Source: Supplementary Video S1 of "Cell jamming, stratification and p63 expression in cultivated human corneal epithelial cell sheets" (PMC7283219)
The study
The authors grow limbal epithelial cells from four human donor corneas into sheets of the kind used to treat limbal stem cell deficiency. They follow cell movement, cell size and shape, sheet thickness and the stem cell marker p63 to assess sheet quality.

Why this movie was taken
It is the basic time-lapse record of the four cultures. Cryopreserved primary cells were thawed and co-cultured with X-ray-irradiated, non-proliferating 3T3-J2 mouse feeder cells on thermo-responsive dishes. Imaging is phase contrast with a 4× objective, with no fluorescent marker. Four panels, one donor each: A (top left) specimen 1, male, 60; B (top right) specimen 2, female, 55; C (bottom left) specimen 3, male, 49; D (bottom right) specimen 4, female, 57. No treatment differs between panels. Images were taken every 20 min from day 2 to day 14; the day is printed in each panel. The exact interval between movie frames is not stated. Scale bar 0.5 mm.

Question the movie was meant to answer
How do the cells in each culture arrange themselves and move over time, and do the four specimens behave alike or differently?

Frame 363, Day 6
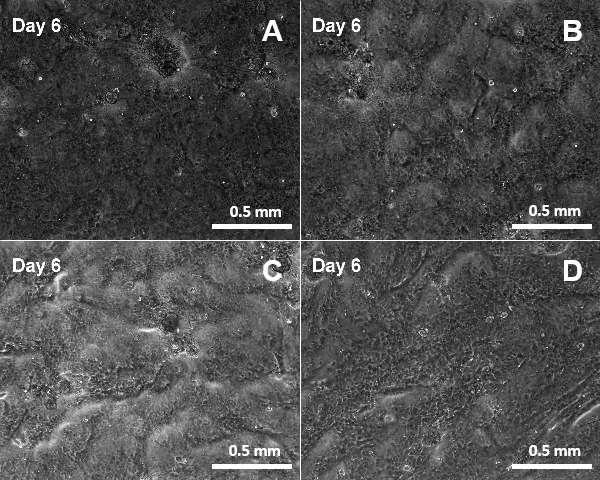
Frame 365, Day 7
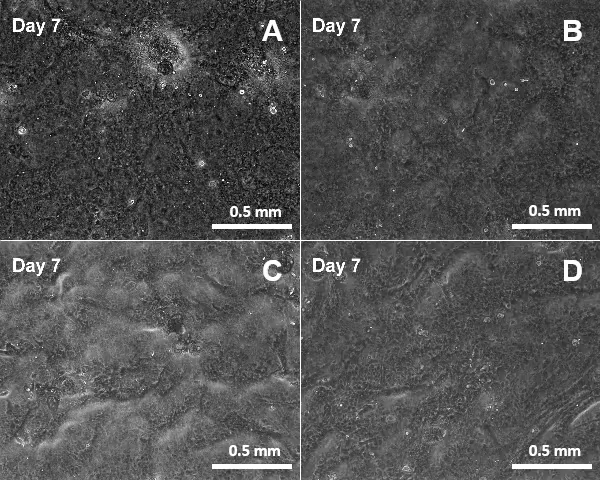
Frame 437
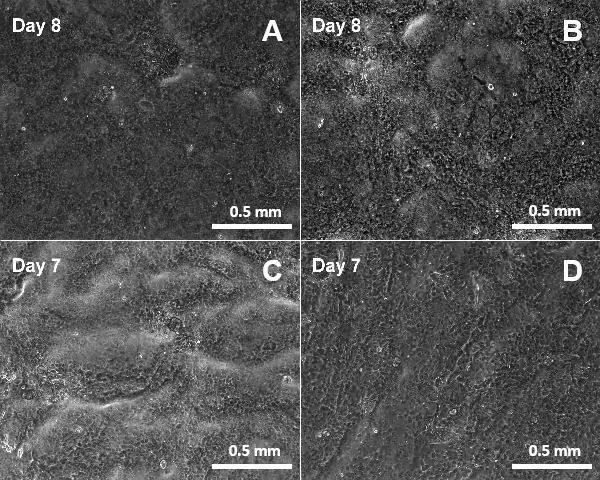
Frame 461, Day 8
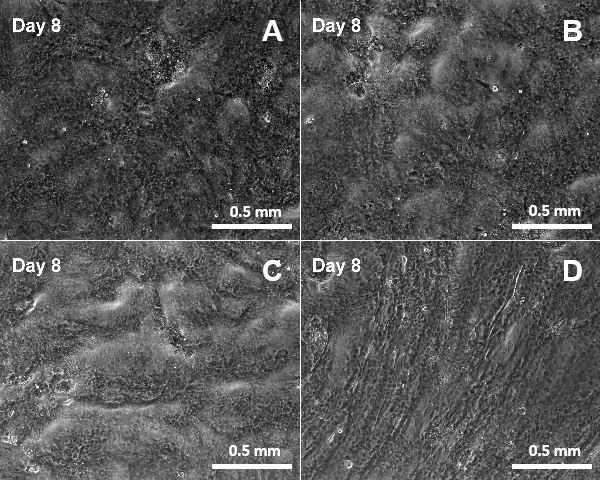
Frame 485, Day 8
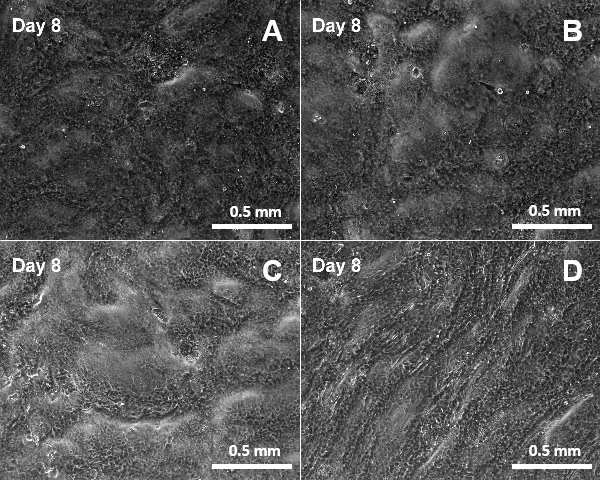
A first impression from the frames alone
The same daily step fails to move arrested sheets on days 6-7 but triggers bursts from day 9: the sheets seem to regain responsiveness. Seen: abrupt brightness steps recur about every 72 frames, one day at the stated 20-min imaging. Around days 6-7 they leave specimens 1 and 2 nearly still. From day 9 each step is followed by a jump in movement that fades over the day; the specimen 2 kymograph goes from nearly flat tracks to steep, decaying ones. Known: serum or EGF can mobilise confluent keratinocyte sheets. Inference: if the step is a medium change or handling each time, the stimulus stayed similar while the sheet's state changed, for example through receptor levels, density lost by shedding, weaker adhesion, or a suprabasal layer that can slide. A refractory period followed by re-sensitisation would matter for choosing when to harvest.

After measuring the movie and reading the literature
Sheets stop, then resume, answering a daily disturbance
In one movie of four donor cultures, an unrecorded daily disturbance (perhaps feeding) was followed by a surge of movement at 7 of 8 steps on days 4-5, 1 of 8 on days 6-7 and 24 of 24 on days 9-14; the quiet spell also touched the one donor sheet that never stopped moving, so jamming alone may not explain it.

What cannot be tested comes first. The paper gives no feeding schedule, there is no second movie, and no mock change or inhibitor exists. The cause of the daily event, and whether it was the same each day, are unknown.

What is seen is a daily disturbance whose effect on movement is present, mostly lost, then regained. Using wrong-phase windows from the same specimen as the null, a burst follows 7 of 8 steps on days 4-5, 1 of 8 on days 6-7, 1 of 4 on day 8 and 24 of 24 on days 9-14. A later 2-6 h window gives 6/8, 0/8, 1/4 and 22/24. In sheets that had stopped (specimen 1 days 6-8, specimen 2 days 7-8) none of 5 steps gave a burst. The bursts peak 1-3 h after the step.

The event did not vanish on silent days. In specimen 1 brightness still rises 18-33% on days 6-8, the dish jumps about 3 px with little deformation, and on day 6 loose cells are rearranged over a still sheet. Similar evidence is thinner in specimens 2 and 4 and lacking in specimen 3.

The first reader had the pattern, but missed the early bursts and placed the recovery in jammed sheets alone. Specimen 4, which never jammed, gave 0 of 2 bursts on days 6-7, though its fast motion makes this a weak test, and Fig 1a and S1 show short rises there. On day 5 cells were already near their smallest (Fig 2), yet three of four sheets surged. Later gains follow cell area (rho 0.55-0.85), but area also follows age. Thickness is not the common factor, since thick and thin sheets both burst (Fig 3). Specimen 2 did give a short burst on day 6.

The source paper plots these peaks (Fig 1a) without remark and describes arrest and restart as jamming and unjamming. The nearest paper I opened, PMC6131553, shows starved HaCaT sheets mobilised once by serum or EGF, more slowly. What remains new is the time course of response to a repeated event in primary limbal sheets.

I think handling triggers the bursts (0.9), feeding probably (0.7), and that the sheets rather than the stimulus changed (0.5). A changed stimulus, depletion within each day, and cooling of the dish remain open. Receptor re-sensitisation is conjecture (0.1). The culture log, then mock, cooling-only and fresh-medium changes on days 5, 7 and 11 with an EGFR inhibitor, would decide. For these four cultures, speed depends on time since the step and should be compared at matched times.

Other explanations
1. Feed-starve cycle: older cultures use up factors within a day, slow, and are restimulated. For: speed falls within each day; serum restimulation of starved keratinocyte sheets gives bursts (PMC6131553, PMC9371707). Against: HaCaT cells needed 48 h starvation for the full effect and peaked at 8-16 h, not 1-3 h; bursts occur on days 4-5; and thin specimens 3 and 4 burst too. About 0.3; overlaps the best reading.
2. Mechanical jamming alone: signal received, sheet cannot flow. For: 0/5 bursts in arrested sheets; small, round cells (Fig 2). Against: large day-5 bursts at near-minimum cell area; specimen 4 silent 0/2 on days 6-7 without jamming. About 0.3, overlaps.
3. Different stimulus on days 6-7 (dish moved or lid opened, not fed; or another medium), common to all donors. For: no log; the dip is shared by all four specimens (1/8). Against: similar brightness step and dish jump on silent and responsive days in specimen 1; loose cells rearranged on day 6, which agitation alone could do. About 0.25.
4. Cooling of the thermo-responsive dish loosens adhesion. For: UpCell dish. Against: no detachment seen. Untested, about 0.1.
5. Imaging artefact (dish shift, focus, contrast). Explains the 1-2 frame spikes, including days 6-8; not hours of motion. Below 0.03 for days 9-14.
Rivals overlap, so the figures need not sum to 1.

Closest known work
Nearest: PMC6131553 (opened): confluent HaCaT sheets, starved then given serum or EGF, show an EGFR-dependent collective burst (mean maximum 37 µm/h at 8-16 h); full effect needs 48 h starvation. Same: a still sheet is mobilised by a stimulus and prior state sets the size. Differs: one deliberate stimulus, a cell line, slower rise, no repeated stimulus. Left as new: under one roughly daily event, response present, then mostly lost, then regained over two weeks in primary limbal sheets.
PMC9371707 (opened): response scales with quiescence depth and a tension threshold; differs likewise.
PMC12866692 (opened): EGF turns jammed starved HaCaT into flocking; differs likewise.
PMC10392064 (opened): EGF/EGFR governs oral keratinocyte motility, at 50-60% confluence.
PMC13571252 (opened): time-dependent undulating motion in oral mucosa sheets; no step-aligned response in the passages read.
PMC6904747, PMC8128884: abstracts only.

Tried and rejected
Whole-panel phase correlation across steps: fails once the sheet flows. Panel offset as timing control: 0-4 frames, too small. PIV threshold 0.55: loses fast-flow windows. A check saved the ensemble PIV, then crashed on an empty window; its counts were rerun in a check. Response set by prior speed: not supported. My earlier statement that specimen 2 gained nothing on day 6 was wrong for the first hours and is withdrawn. Jamming as the sole modulator: weakened by specimen 4 and by day-5 bursts. End slow-down at frames 937-947 not pursued. Ten literature searches found no report of response to routine feeding lost and regained.

